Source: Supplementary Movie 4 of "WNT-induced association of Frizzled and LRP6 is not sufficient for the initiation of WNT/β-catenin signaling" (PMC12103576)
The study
The authors use BRET, signalling assays, RNA sequencing and single-molecule imaging to examine how WNT proteins act on the receptor Frizzled 5 (FZD5) and the co-receptor LRP6.

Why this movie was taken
It is one of a series comparing untreated cells with cells given WNT-3A or WNT-16B, early or late. This one is early WNT-3A (100 nM, within 10 min; the text says 2-10 min). Live CHO-K1 cells transiently express SNAP-FZD5 (dye SiR-647) and Halo-LRP6 (dye R110) at low density and were imaged by TIRF at 37 °C. The movie is not raw fluorescence: it shows computer-derived single-particle tracks on white, made from Supplementary Movie 3. Magenta = FZD5 tracks, green = LRP6 tracks, blue = tracks scored as the two moving together. Single panel. Original imaging was one frame per 33 ms, 400 frames; this file has 100 frames, so its exact frame interval is unsure. Playback is described as real time. No clock or scale bar is visible in the frames supplied.

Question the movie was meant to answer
How do individual FZD5 and LRP6 molecules move soon after WNT-3A is added, and where, if anywhere, are their tracks scored as joint?

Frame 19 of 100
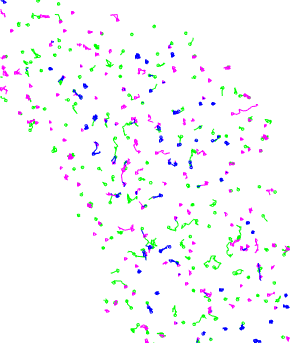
The basal plasma membrane of a living CHO-K1 cell carries two WNT receptors here: FZD5, which spans the membrane seven times, and LRP6, which spans it once. From other work, a lipid-modified WNT such as WNT-3A docks on Frizzled's extracellular cysteine-rich domain and also contacts LRP6, and cross-linking the two appears to be the main trigger of β-catenin signalling [PMC7442489]: Dishevelled and Axin gather beneath the membrane, LRP6 is phosphorylated and β-catenin is stabilised. The experiment asks how single receptors move within minutes of WNT-3A arriving, and whether any travel as pairs.

Some pairs formed before recording began: the very first frame already holds about 28 joint sites beside 133 FZD5 and 121 LRP6 tracked alone, roughly one tracked FZD5 in six. By now both receptors are dispersed across the cell's footprint, with no single large cluster. Many molecules have compact tracks, either because they are confined or because they have been followed only briefly, while others have wandered along longer, crooked paths that look diffusive. Joint tracks are a minority, some compact and others extended, and several adjoin a stretch of FZD5 or LRP6 moving alone, as if partners had met or parted. Joint scoring means proximity within optical resolution, so chance encounters remain possible. The study's untreated cell starts with only about 1% of FZD5 joint, which fits WNT-3A promoting pairing, but one cell of each cannot prove it.

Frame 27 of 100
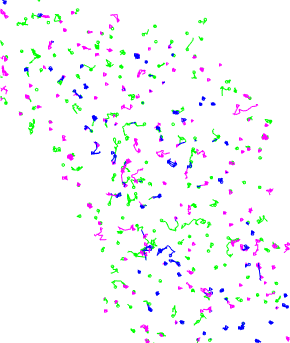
FZD5 and LRP6 keep exploring the basal membrane individually, while joint states form, persist or dissolve one at a time rather than sweeping across the cell. One joint pair in the lower centre has kept travelling together, lengthening its path into a bent, hooked line, whereas another has retraced the same small patch until its track became a tangle. The first fits free diffusion of a pair; the second suggests temporary confinement, probably by the cortical actin meshwork or a membrane nanodomain.

Pairing also looks reversible. Near the upper left, an LRP6 that carried a short older joint stretch but was moving alone became scored as joint again about halfway through and remained so, while a joint stretch that appeared near the cell's centre lasted about two frames before giving way mostly to LRP6 moving alone. A looping LRP6 track vanished midway, probably through bleaching or loss of tracking, though endocytosis cannot be excluded. Both receptors remain dispersed, with no large assembly forming over this interval.

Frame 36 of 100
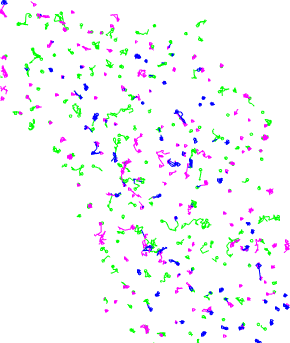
FZD5 and LRP6 continue to trade between solo and joint movement at scattered sites, so their association looks dynamic, with no membrane-wide switch. Just right of the upper centre, a pair that had stayed compact made a longer excursion while still scored as joint, which suggests that pairing does not itself immobilise the receptors. The tangled pair below it has only widened its small patch, so it remains constrained but perhaps not fixed.

Contacts differ in duration. Below the cell's centre, an LRP6 beside an FZD5 was scored as joint for a few frames, then mostly continued alone, as a brief encounter or weak binding would produce. Slightly lower, FZD5 at the end of a long LRP6 path returned to joint scoring and kept it, possibly because the partners stayed close or reassociated. The hooked pair followed earlier abruptly disappeared; bleaching or lost tracking is likelier than proven dissociation. LRP6 at the right lengthened its solo path, so diffusing, apparently unpaired receptors remain available.

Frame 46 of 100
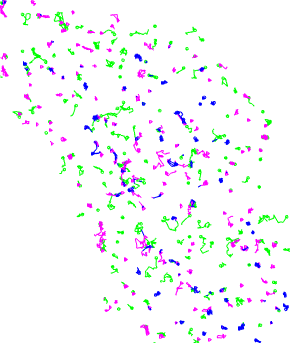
FZD5 and LRP6 keep meeting and parting locally, with no rise in joint tracking across the whole membrane, as expected from diffusion-driven encounters of varying lifetime. Below the cell's centre, a compactly moving LRP6 beside an FZD5 became scored as joint early in the interval and stayed so for about seven frames, building a small tangle, then the joint scoring stopped while both were still tracked side by side. Weak binding or shared confinement would give such a spell, and loss of a dye is not needed to end it. Just above the centre, an LRP6 has only now travelled down to an FZD5 and been scored as joint, too recently to distinguish capture from passing.

A lone FZD5 beside the neighbouring joint site, to the right of the tangled pair followed earlier, moved into the gap and lingered there before its track came to bridge the two sites. It therefore looks like an FZD5 shuttling between sites that already hold receptors, rather than one simply escaping the tangle. Another FZD5, beside the lower-centre joint tracks, made a wide solo loop, so receptors near pairing sites remain mobile.

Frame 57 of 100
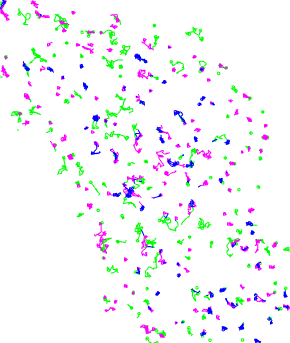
FZD5 and LRP6 continue to exchange between solo and joint states, and the possible capture flagged earlier proved real but short. The LRP6 that had just reached an FZD5 above the centre went on moving with it until frame 52, and their joint track grew into a small loop. Then the two parted: LRP6 drew away alone while FZD5 was still tracked at the loop. Because neither signal was lost, this is a separation rather than bleaching, after about seven joint frames.

Below the centre, the earlier LRP6 partner of a confined FZD5 dropped out of tracking, and a different LRP6 that had arrived along a long path was scored as joint there by the last frame. FZD5 at such a site can apparently meet one LRP6 after another. Among the lower-centre pairs, a long FZD5 path running from a crowded patch into a curved joint stretch vanished late in the interval, leaving a compact tangle of joint and FZD5 movement. The solo FZD5 path between the tangled pair and its neighbouring joint site persists, and that neighbour's track has enlarged, so partner exchange is possible but unproven.

Near the lower right, a compact pair stretched its path while still joint, again showing that paired receptors can move. The long solo LRP6 track at the right disappeared early, probably through bleaching or lost tracking. Pairing remains scattered, with no large assembly.

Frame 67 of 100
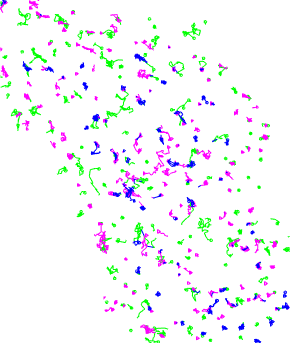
FZD5 and LRP6 still exchange between joint and solo movement. The clearest parting is at the joint loop just right of the upper centre, where a pair had made its excursion and then stayed: from frame 59 an LRP6 moved off alone and kept going, while FZD5 was tracked alone at the loop. With both signals present just after the split, true separation is likelier than bleaching. A long-compact pair near the top likewise gained a solo LRP6 stretch running away from it, so even lasting proximity need not mean stable binding.

Below the centre, the LRP6 with the long crooked path wandered up beside an FZD5 track, passed it and went on alone, so nearness did not lead to lasting pairing. Another LRP6 following the same route was scored as joint there for two frames, then these linked tracks disappeared, so how that encounter ended is unknown. A new joint site appeared to its left.

A solo LRP6 nearby left its tangled patch on a straighter excursion, consistent with temporary confinement without FZD5 pairing, perhaps by cortical actin. A pair at the lower right also travelled while joint. New contacts and losses remain scattered, with no large assembly.

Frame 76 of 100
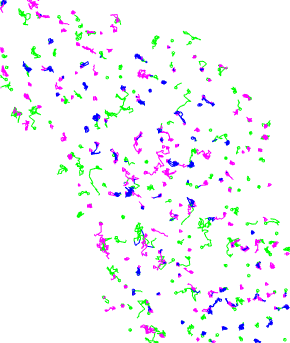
FZD5 and LRP6 keep meeting and parting at scattered sites. The clearest new encounter is just right of the lower centre, where a lone FZD5 wandered toward the tangled LRP6 patch and was scored as joint at its edge late in the interval. It is too recent to separate capture from chance, and FZD5 may simply have entered membrane that already held LRP6.

Right of the upper centre, the LRP6 leaving its joint loop has travelled much farther, so it is no longer held there. A solo FZD5 stays tracked at the loop behind it, which favours real separation over bleaching of FZD5's dye. Near the upper right, a pair made a clear excursion while joint, again showing that pairing need not immobilise the receptors. It came to rest where an FZD5 had been tracked alone, so it joined membrane that already held receptor.

One earlier reading weakens: the solo LRP6 stretch beside the long-compact pair near the top has largely vanished while the joint track persists, so it may have belonged to another LRP6. No large assembly forms.

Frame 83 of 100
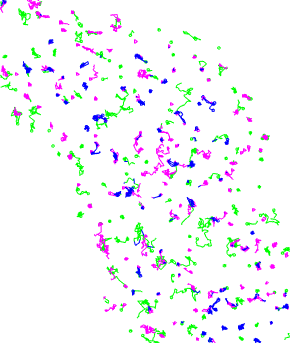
FZD5 and LRP6 still meet and part at scattered sites, and the recent encounter beside the tangled LRP6 patch, right of the lower centre, now looks like repeated contact. FZD5 slipped out of joint scoring and moved alone for about five frames, then was scored as joint again over the last two. Quick re-meeting would follow if loose binding or a shared confinement zone kept the partners close, though a momentary localisation error could mimic it.

Nearness does not always become pairing: at the lower left, an LRP6 left its tangled patch and ran straight to an FZD5, while another FZD5 moved into the patch, but no joint track has appeared at either. New joint sites did form at the upper left and, only in the last frame, just right of centre, where an FZD5 had been alone.

The upper-right pair kept travelling while joint, adding a hooked end, and the LRP6 that left the joint loop right of the upper centre still roams alone. A long LRP6 track at the left edge vanished, probably through bleaching or lost tracking. No large assembly forms.

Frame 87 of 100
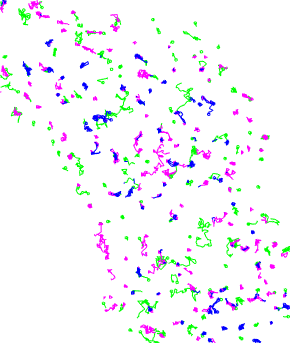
FZD5 and LRP6 still form and lose joint states locally, but several losses here look like lost tracks rather than separations. A long-followed joint site below the centre vanished together with its adjoining solo FZD5 and LRP6 paths in the last frame, and a tangled LRP6 at the lower left disappeared along with its joint stretches, leaving FZD5 alone. Bleaching or failed linking is likelier than receptors unbinding.

A better candidate for parting lies further down, where LRP6 extended a short solo path from a compact joint site over several frames; bleaching of FZD5's dye would look the same. The LRP6 that ran to a lone FZD5 ended unscored as joint, so that approach led to no detected pairing.

Partner change now has its best example. Beside the path of the LRP6 that left the joint loop right of the upper centre, a different FZD5 became scored as joint, and the joint stretch links to that LRP6 path, although more than one LRP6 may share it. A new joint site also appeared beside an LRP6 right of the lower centre and persisted. At the nearby site of repeated contact, FZD5 and LRP6 were again tracked separately from frame 84, before LRP6's track ended in the last frame, so the contacts were repeated but short.

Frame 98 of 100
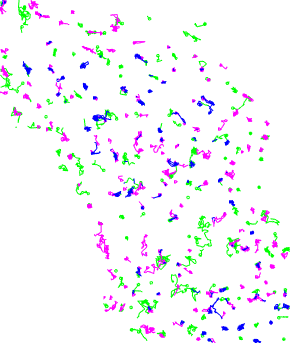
FZD5 and LRP6 remain locally dynamic to near the end of the movie, with several contacts ending while both partners are still visible. The LRP6 path that had left the joint loop right of the upper centre stayed joint with its second FZD5 until frame 91. FZD5 then drew aside alone, and the LRP6 track ended only later, about six joint frames after that meeting began. When it ended, part of the loop's joint path went with it, which confirms that this LRP6 path had belonged to the loop. At the upper right, an LRP6 crossed alone from the mobile pair to a neighbouring FZD5 and was scored as joint there, a second apparent change of partner.

At the lower right, a pair ran along a straighter path while still joint, again showing that pairing leaves receptors mobile; FZD5 then continued alone, with LRP6 unbound or lost. Near the right edge, an LRP6 ran from one FZD5 to another without being scored as joint, so proximity alone is not always counted as pairing. The LRP6 that had left its tangle right of the lower centre lingered in a small patch at the far end of its path, consistent with leaky confinement.

The large branching FZD5 track near the centre vanished, probably for technical reasons. No large assembly formed.

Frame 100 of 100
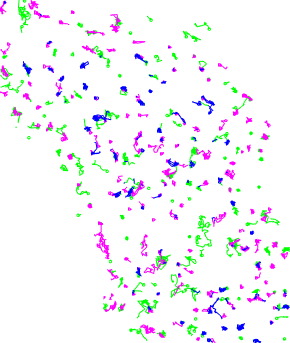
FZD5 and LRP6 are still trading partners one site at a time as the movie ends. Left of the cell's centre, an LRP6 beside the end of an FZD5 path was scored as joint only in the final frame, too late to tell binding from a passing contact. Farther left, FZD5 began a short solo path from the edge of a compact joint site, which may mark a parting, though loss of LRP6's dye would look the same. Below the centre, most of a joint track vanished in one step, leaving FZD5 and a small joint remnant; FZD5 and LRP6 were already being tracked apart there, so this last step only marks the loss of the LRP6 track, probably by bleaching or failed linking.

At the upper right, the joint path beside the mobile pair stretched to where a lone FZD5 had been tracked, so a further partner exchange is possible but unproven. New short solo tracks show receptors newly detected or re-linked. Throughout the frames examined, pairing stayed scattered and often mobile, without a large assembly.

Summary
FZD5 and LRP6 are WNT receptors. In other work, WNT-3A bridges them, which recruits Dishevelled and Axin and stabilises β-catenin. Here, within 10 min of WNT-3A, both diffuse across the basal membrane of a CHO-K1 cell. Each frame adds at most about one straight step to a track, as consecutive 33 ms images would, so the file probably covers about 3.3 s; if it instead samples all 400 images, times are four times longer.

About 28 joint sites existed in the first frame, so pairing preceded the recording. By frame 19 (about 0.6 s) both receptors were dispersed, many in compact tracks, with joint tracks scattered among them. From frames 27 to 57 (0.9–1.9 s) some joint states formed and persisted, while others gave way to solo movement; one capture above the centre lasted seven frames before both partners moved on separately. From frames 59 to 91 (1.9–3.0 s) an LRP6 left its FZD5, roamed alone and was then scored as joint with another. Other losses look like bleaching or failed linking. By frame 100 (about 3.3 s) pairs at the upper and lower right had travelled while joint, and other joint sites had stayed in place since frame 19. No large receptor assembly formed, although tracks do not show how many molecules a site holds.

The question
The movie answers this partly. Individual FZD5 and LRP6 molecules move heterogeneously: some stay in compact patches, while others wander along crooked paths (frames 19, 46 and 67). Joint tracks are scattered over the footprint, not gathered at one edge or in one cluster, and include both confined and mobile pairs (frames 67, 87 and 100). Most FZD5 and LRP6 tracks remain solo or only partly joint. Drawn paths retain history until a track ends, so a joint stretch need not mean current pairing, and its disappearance need not mean parting. Compared with the study's other track movies, pairing is frequent here: in the first frame about 17% of tracked FZD5 is joint, against about 1% in the untreated cell and 2% for a β2-adrenergic receptor with LRP6, although those cells carry more tracks. By the last frame, joint stretches make up about 18% of the drawn tracks, against about 5% and 4%. This fits WNT-3A promoting pairing, but with one cell per condition it cannot prove it; that needs many cells, quantified joint lifetimes and an estimate of chance overlap.

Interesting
First, many joint sites hold their place: of 77 present at frame 19, 56 kept a joint stretch at the same spot to frame 100. In the source fluorescence, first-frame joint sites are also brighter in both receptors than solo ones, so some may hold several copies. They could be held by cortical actin or clathrin structures. I am fairly sure of the persistence, unsure of the cause. Imaging labelled clathrin alongside, or disrupting actin with latrunculin, would test this.

Second, pairs at the upper right (frames 67–100) and lower right travelled while scored as joint, yet some contacts ended after six or seven frames with both partners still tracked. Shared movement favours physical association over two receptors merely resting nearby, and the clean partings suggest that some of it is short-lived. My confidence is moderate. Comparing step correlations and joint lifetimes with randomised tracks, and with an FZD5 mutant unable to bind WNT, would test it.

Third, a solo FZD5 track beside the lower-left cell edge stretched roughly along that edge between frames 46 and 100. Edge geometry or cortical actin could guide its diffusion. My confidence is low, with one main example. Testing needs many edge tracks, analysed for directional bias against labelled actin.

